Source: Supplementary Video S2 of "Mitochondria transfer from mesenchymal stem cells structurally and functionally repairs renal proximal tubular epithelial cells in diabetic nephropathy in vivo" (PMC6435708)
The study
The authors make rats and mice diabetic with streptozotocin (STZ) and study how bone marrow-derived mesenchymal stem cells (BM-MSCs), and mitochondria isolated from them, interact with proximal tubular epithelial cells (PTECs) of the kidney, in animals and in culture.

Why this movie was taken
It is one of two time-lapse movies of the co-culture. Primary PTECs from STZ-diabetic rats (unlabelled) are grown with rat BM-MSCs carrying a lentiviral DsRed2 that labels their mitochondria (red). Red fluorescence is overlaid on grey phase contrast, in a single panel. Filming began 12 h after the co-culture started; the printed clock (h:min:s) counts from the start of filming and runs from 0 to 23:55, about 5 min per distinct frame as judged from the frame count. Scale bar 50 µm. An arrow marks the red signal the authors follow (the legend calls it yellow; it is white in the frames shown).

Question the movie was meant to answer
Where is the red mitochondrial label in the co-culture, and what happens over about a day to the signal marked by the arrow?

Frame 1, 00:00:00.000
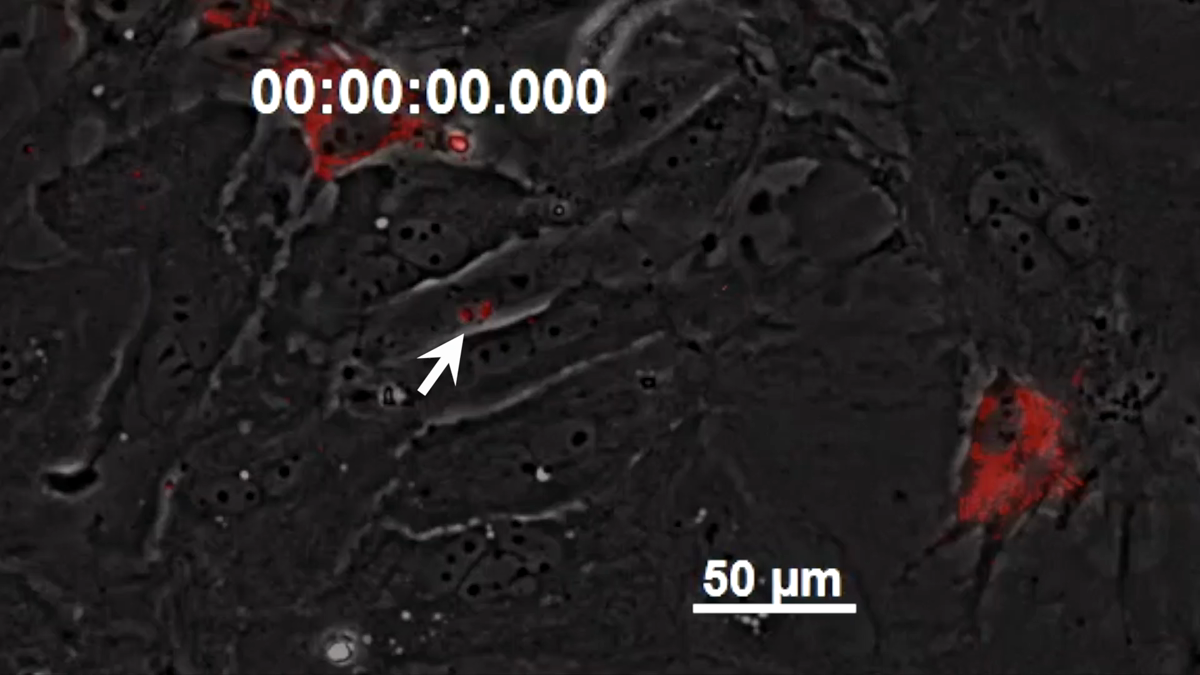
Proximal tubule cells reabsorb most of the kidney's filtrate, and mitochondrial ATP powers the sodium pumps behind that work, so mitochondrial damage in diabetes hits them hard. Here, tubule cells from diabetic rats share a dish with bone marrow stem cells whose mitochondria carry DsRed2. In other co-cultures, stem cells pass mitochondria to stressed neighbours through tunnelling nanotubes, vesicles or cell fusion (PMC5007684, PMC11127344); this movie asks whether label lies in tubule cells and what becomes of it.

The tubule cells form a nearly continuous, flattened sheet, their pale nuclei showing dark nucleoli. Two strongly labelled cells, presumably stem cells, hold dense mitochondrial networks around their nuclei, and one extends thin processes over its surroundings. The arrow marks a small pair of DsRed2-positive bodies beside the border between an elongated binucleate cell and its broader neighbour, on the neighbour's side, roughly 50 µm from the nearest strongly labelled cell. A few fainter specks lie over other unlabelled cells.

No bridge joins the pair to a stem cell now. Its history is visible, though: the companion movie of this same field ends with the same cells and the same pair in nearly this arrangement. There the pair traces back about nine hours to a labelled process between two stem cells, which broke into beads as they drew apart. This makes autofluorescent granules unlikely as its source. It also means filming here probably began later than the stated 12 h of co-culture. Left-behind pieces could hold intact mitochondria or be taken up into lysosomes, where red proteins resist digestion (PMC9385206). A single overlay cannot prove they are inside the cell.

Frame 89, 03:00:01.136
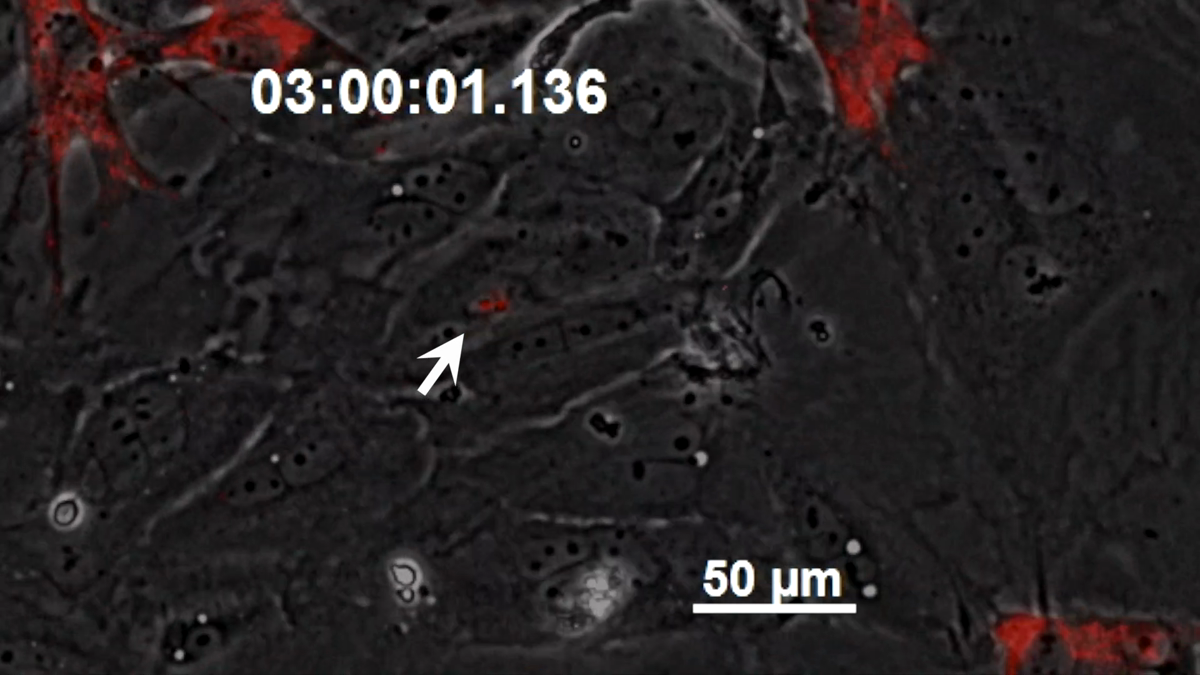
The stem cells are crawling over the tubule sheet while the arrowed label stays with its unlabelled host. The stem cell on the far side of the sheet travels about 70 µm in three hours, its mitochondria carried along around the nucleus, and is partly out of view by 3 h. A thin strand runs from behind it toward another labelled cell that enters after about an hour. Much of this strand follows the edge of an unlabelled multinucleate cell and was there from the start, so it is probably that cell's border joined to a retraction tail. No DsRed2 is visible in it, so it is not evidence of a mitochondrial bridge. On the near side, a further stem cell enters within half an hour and spreads finger-like labelled processes over the sheet.

The arrowed bodies shift only several micrometres along the border between the elongated cell and its broader neighbour, switching between a loose row of dots and a tight cluster. Because they did not follow any stem cell, they are probably not the tip of one's process. Their small rearrangements suit organelles jostled inside the host, though bodies stuck to its surface remain possible. They have not spread into a network, so they could still be mitochondria or lysosomal contents.

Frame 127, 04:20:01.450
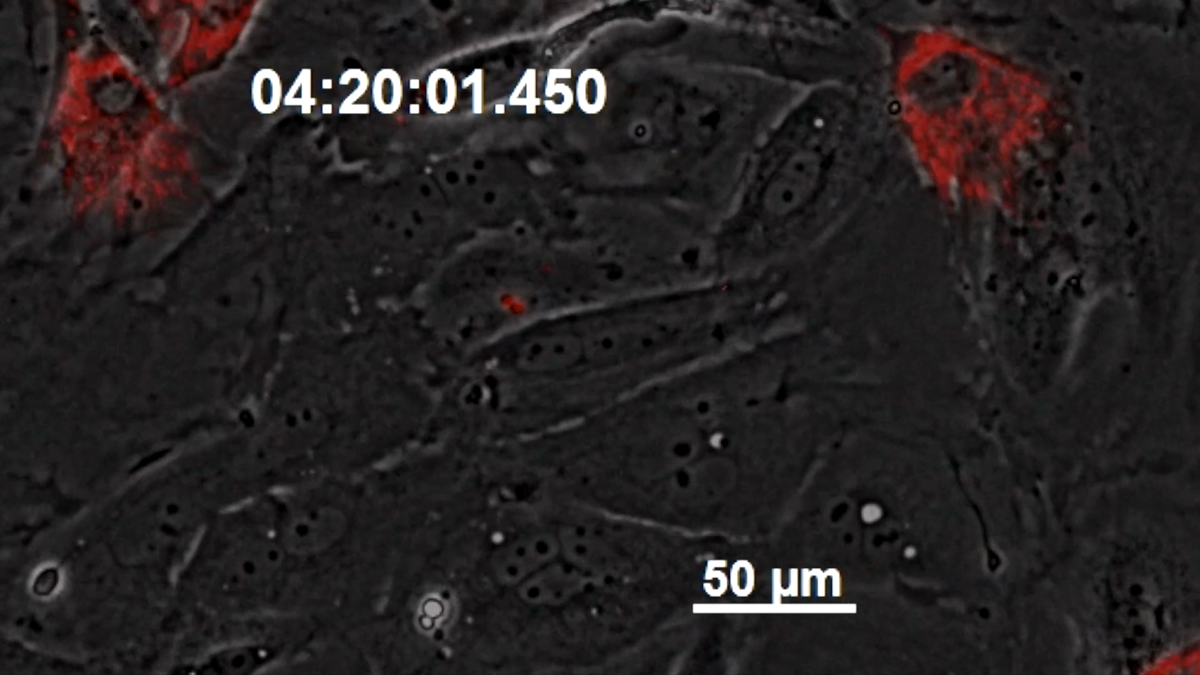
The stem cells are probing the tubule sheet by extending and withdrawing processes, while the arrowed label stays put. The first far-side stem cell crawls almost out of the field. The one that entered later spreads further into view over its unlabelled neighbours and, by about 3:45, pushes out a tapering process that carries DsRed2-positive mitochondria some 40 µm along a cell border. By 4:10 most of that label is gone from the process. The mitochondria were probably drawn back with the cytoplasm, and no large labelled body remains behind. A few faint specks over the adjacent cell may lie in the stem cell's thin edge, so they do not establish transfer. Another stem cell also pulls in its long process and broadens.

The arrowed bodies tighten into one compact cluster and shift about 7 µm, still isolated from any labelled cell. A clearer border now supports the broader cell beside the elongated one as their host. Clustering fits either mitochondria or a lysosome. One faint speck stays fixed while cells move, so it is probably a camera artefact.

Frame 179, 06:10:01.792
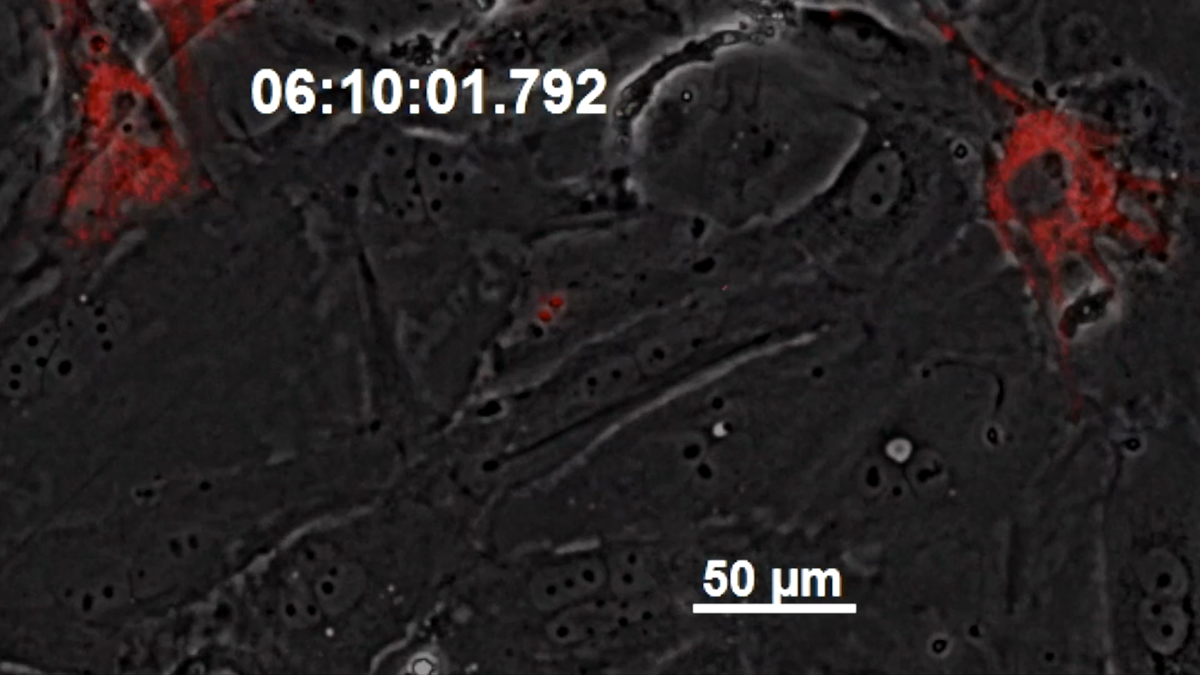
The stem cell that entered after the first hour is now the only one on the far side of the sheet; the one filmed there at the start has left the field. It keeps migrating and turns from a compact shape into a branched one. Its nucleus advances roughly 45 µm, and from about 5:00 it holds out a thin process that carries DsRed2-positive mitochondria some 40 µm beyond the cell body. Further labelled branches follow, including one trailing behind by 5:50. Mitochondria are probably moving along microtubules into these arms. The long process lasts over an hour, unlike the earlier one that emptied, but it stays joined to its cell and leaves no detached label in a neighbour, so this is exploration of the sheet, not demonstrated transfer.

The arrowed bodies loosen from one cluster into a close pair and shift about 11 µm. The neighbouring elongated cell shifts the same way, so local cell movement may carry them. Their persistence without spreading or fading still fits either mitochondria or lysosomal contents.

A broad unlabelled cell nearby retracts and thickens its margin, for reasons not yet clear.

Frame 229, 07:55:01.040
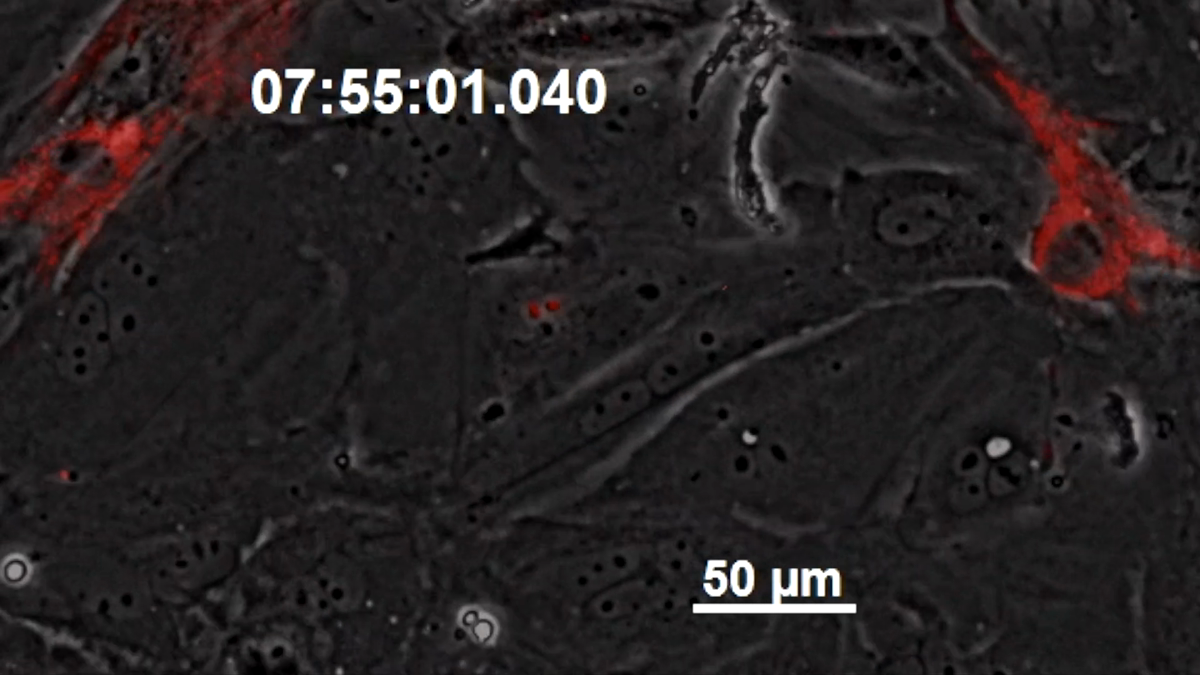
The stem cell on the far side of the sheet is giving up its branched form, and it leaves labelled mitochondria behind. Its nucleus advances about 25 µm and its short arms merge into a spindle, while its long process is stretched into a thin dark strand. By 7:00 a DsRed2-positive body sits at the strand's far end with little label between it and the cell. At 7:55 faint labelled pieces lie roughly 20 and 45 µm beyond the cell on this strand, beside an unlabelled binucleate cell with a bright granule, which has moved about 30 µm toward them. The far end probably stayed stuck while the cell pulled away. In other migrating cells, pieces left on retraction fibres can carry mitochondria and be engulfed by neighbours (PMC10718147). Here the pieces are still on the strand, so uptake is not shown.

The arrowed bodies remain a close pair, moving only a few micrometres while cells around them shift. Their host is stable, but their identity is still open. Other specks appear at different places in single frames, probably drifting debris.

The thickened unlabelled cell partly flattens again, so its retraction was not the start of detachment.

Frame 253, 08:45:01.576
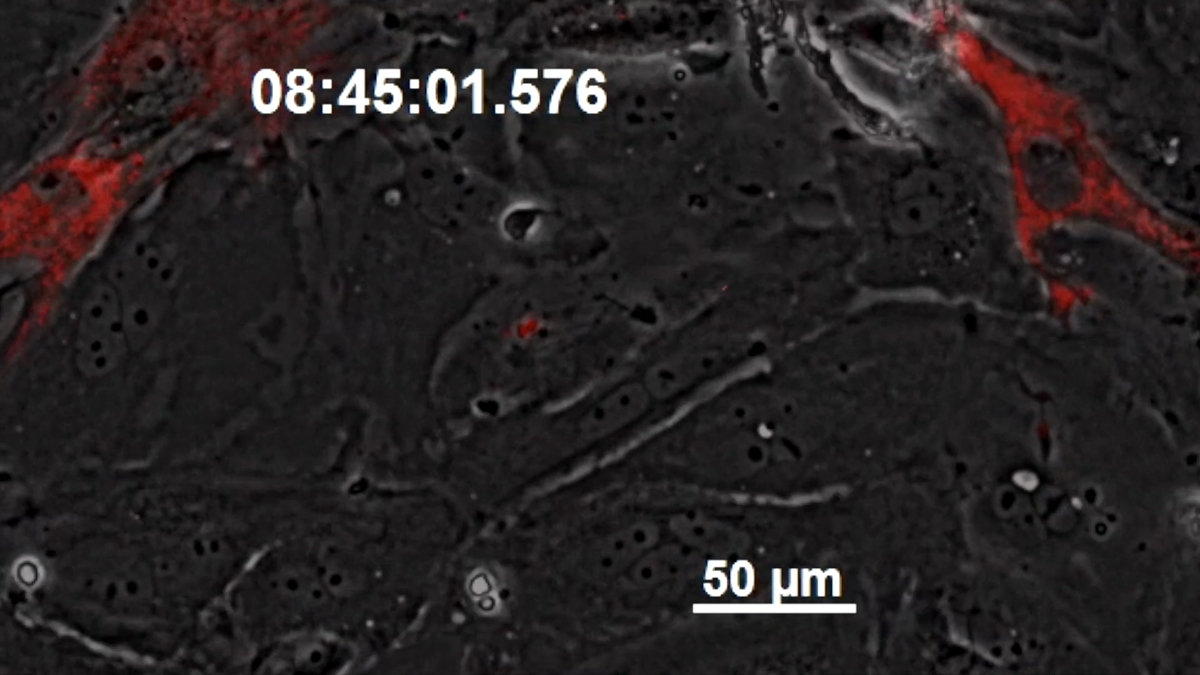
The stem cell on the far side of the sheet reverses direction and loses touch with its shed remnant. Its nucleus withdraws about 27 µm from its former leading end, which stays put, probably still adhering. From about 8:20 the end is drawn into a narrow arm, and by 8:45 a small DsRed2-positive knob remains at its tip, as mitochondria may have been held earlier in the shed process. The older labelled remnant now lies on a short dark strand that no longer visibly reaches the cell. It is probably a broken piece of the process, not yet inside a neighbour.

The arrowed pair tightens into a cluster and shifts about 7 µm, within a host whose curved margin is now clearer. This strengthens the association without separating mitochondria from lysosomal contents. A large labelled body, seen only at 8:00, is probably a floating stem cell or debris, so engulfment remains a plausible source of label for this sheet.

A tubule cell beside the stem cell keeps bright granules near its nucleus throughout. They carry no visible DsRed2, so they are not evidence of transfer.

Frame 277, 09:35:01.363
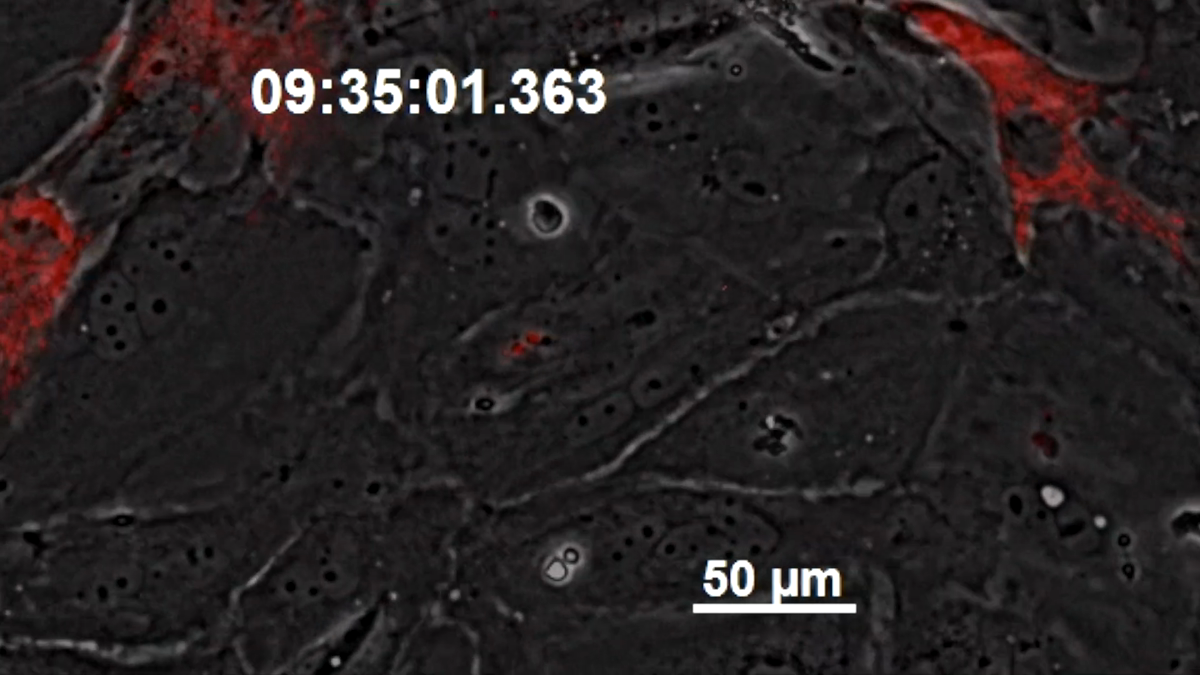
The stem cell on the far side of the sheet recovers its stretched arm instead of shedding it. The DsRed2-positive knob stays near its old position until about 9:15, joined to the cell body by a thin, poorly labelled neck. By 9:35 it has been pulled back about 20 µm and merged with a shortened arm. This corrects my suggestion that mitochondria were left there; release of the adhesion and actomyosin contraction probably drew them in. The older detached fragment, meanwhile, changes from a strand-like remnant to a rounder body, as a membrane-bound piece might when tension is lost. It remains outside the stem cell, but its uptake is not shown.

Another stem cell withdraws from its labelled neighbour, crawling along the edge of a binucleate tubule cell without leaving obvious label in it.

The arrowed cluster loosens into a short row and shifts about 6 µm, while a nearby dark granule and vacuole barely move. This favours movement within the host, though lysosomes are as mobile as mitochondria.

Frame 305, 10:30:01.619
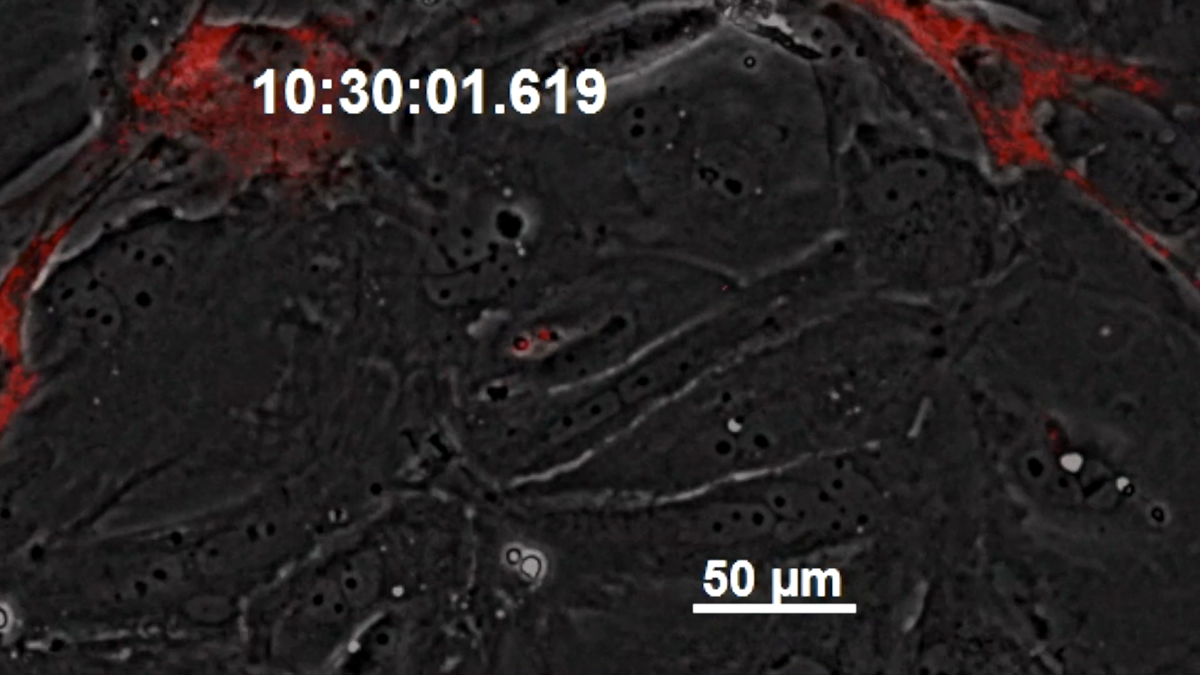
The stem cell on the far side of the sheet continues its retreat: its nucleus moves back about 24 µm and it absorbs the short arm. Its other arm is drawn out into a thin process with a broken line of DsRed2-positive mitochondria. The tip probably still adheres while the body pulls away, a geometry that could shed label, but no piece has detached. The older fragment narrows again, so its rounding was not a lasting relaxation. The unlabelled binucleate cell meanwhile draws closer, its bright granule now within about 9 µm of the fragment, so contact with a possible recipient is now likely.

Another stem cell slims along a binucleate tubule cell on the near side and, from about 10:15, extends labelled mitochondria toward the nearby stem cell's arm. The two arms almost line up, so any contact here is between stem cells, and the tubule cell gains no obvious label.

The arrowed bodies stay nearly in place, then separate into two by 10:30 as the elongated cell beside their host develops thicker margins. One now looks ring-like, which could mean label around a vesicle, a swollen mitochondrion or simple overlap with a dark granule. A large labelled body seen only at 10:00 is probably floating debris.

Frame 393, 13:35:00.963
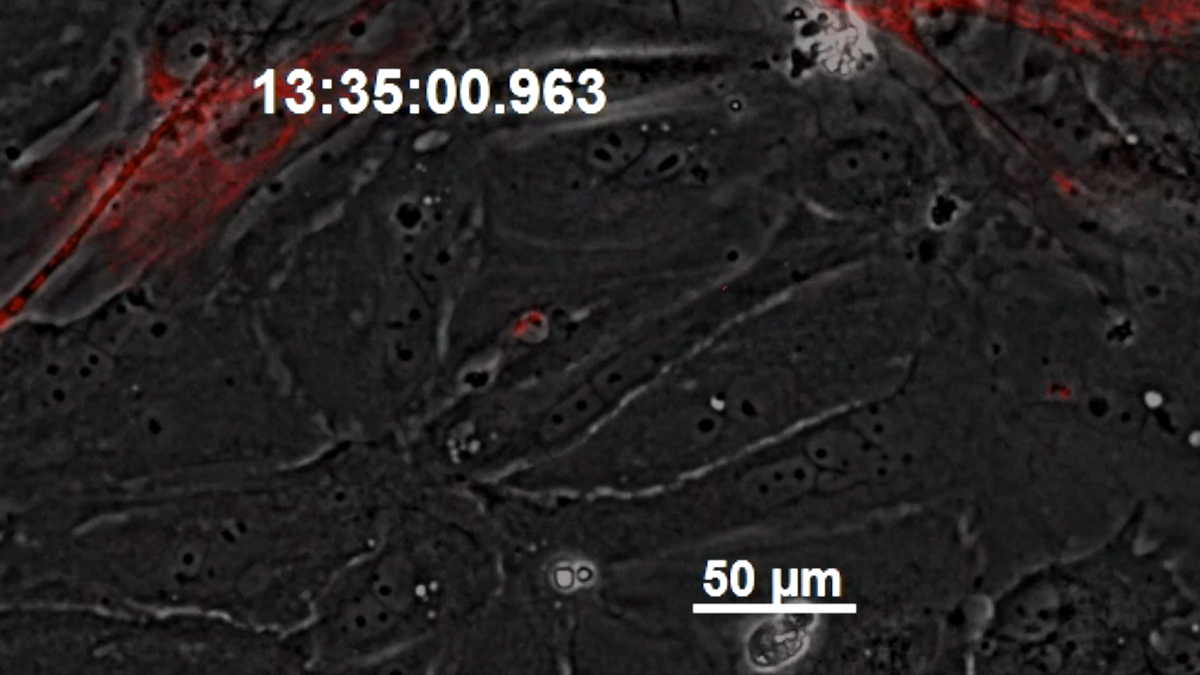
The two stem cells beside the near-side binucleate tubule cell are now overlapping each other rather than feeding label into it. Their arms join into one line by about 11:30, then straighten into a narrow process packed with DsRed2-positive mitochondria in single file. The broad stem cell spreads along and under or over this process. Because it crosses a labelled cell, its owner is unclear, as is any cytoplasmic continuity. A faint spot over the tubule cell at 11:30 does not persist, so it is not evidence of transfer.

The stem cell on the far side of the sheet keeps retreating. Its process thins to a dark strand with a few beads, and from about 12:35 a small labelled knob sits near its end, probably held by adhesion. The older fragment shifts about 14 µm and shrinks to a compact dot whose peak signal rises by more than half. Its label has been compacted or brought into focus, and it no longer looks like a strand. The nuclei of the unlabelled binucleate cell move on ahead, leaving it near that cell's edge.

The arrowed bodies regroup against a round vacuole. This supports the earlier ring-like view and slightly favours an endolysosomal compartment, though mitochondria could simply lie beside it. A blebbing, unlabelled body at 13:35 may be a dying cell.

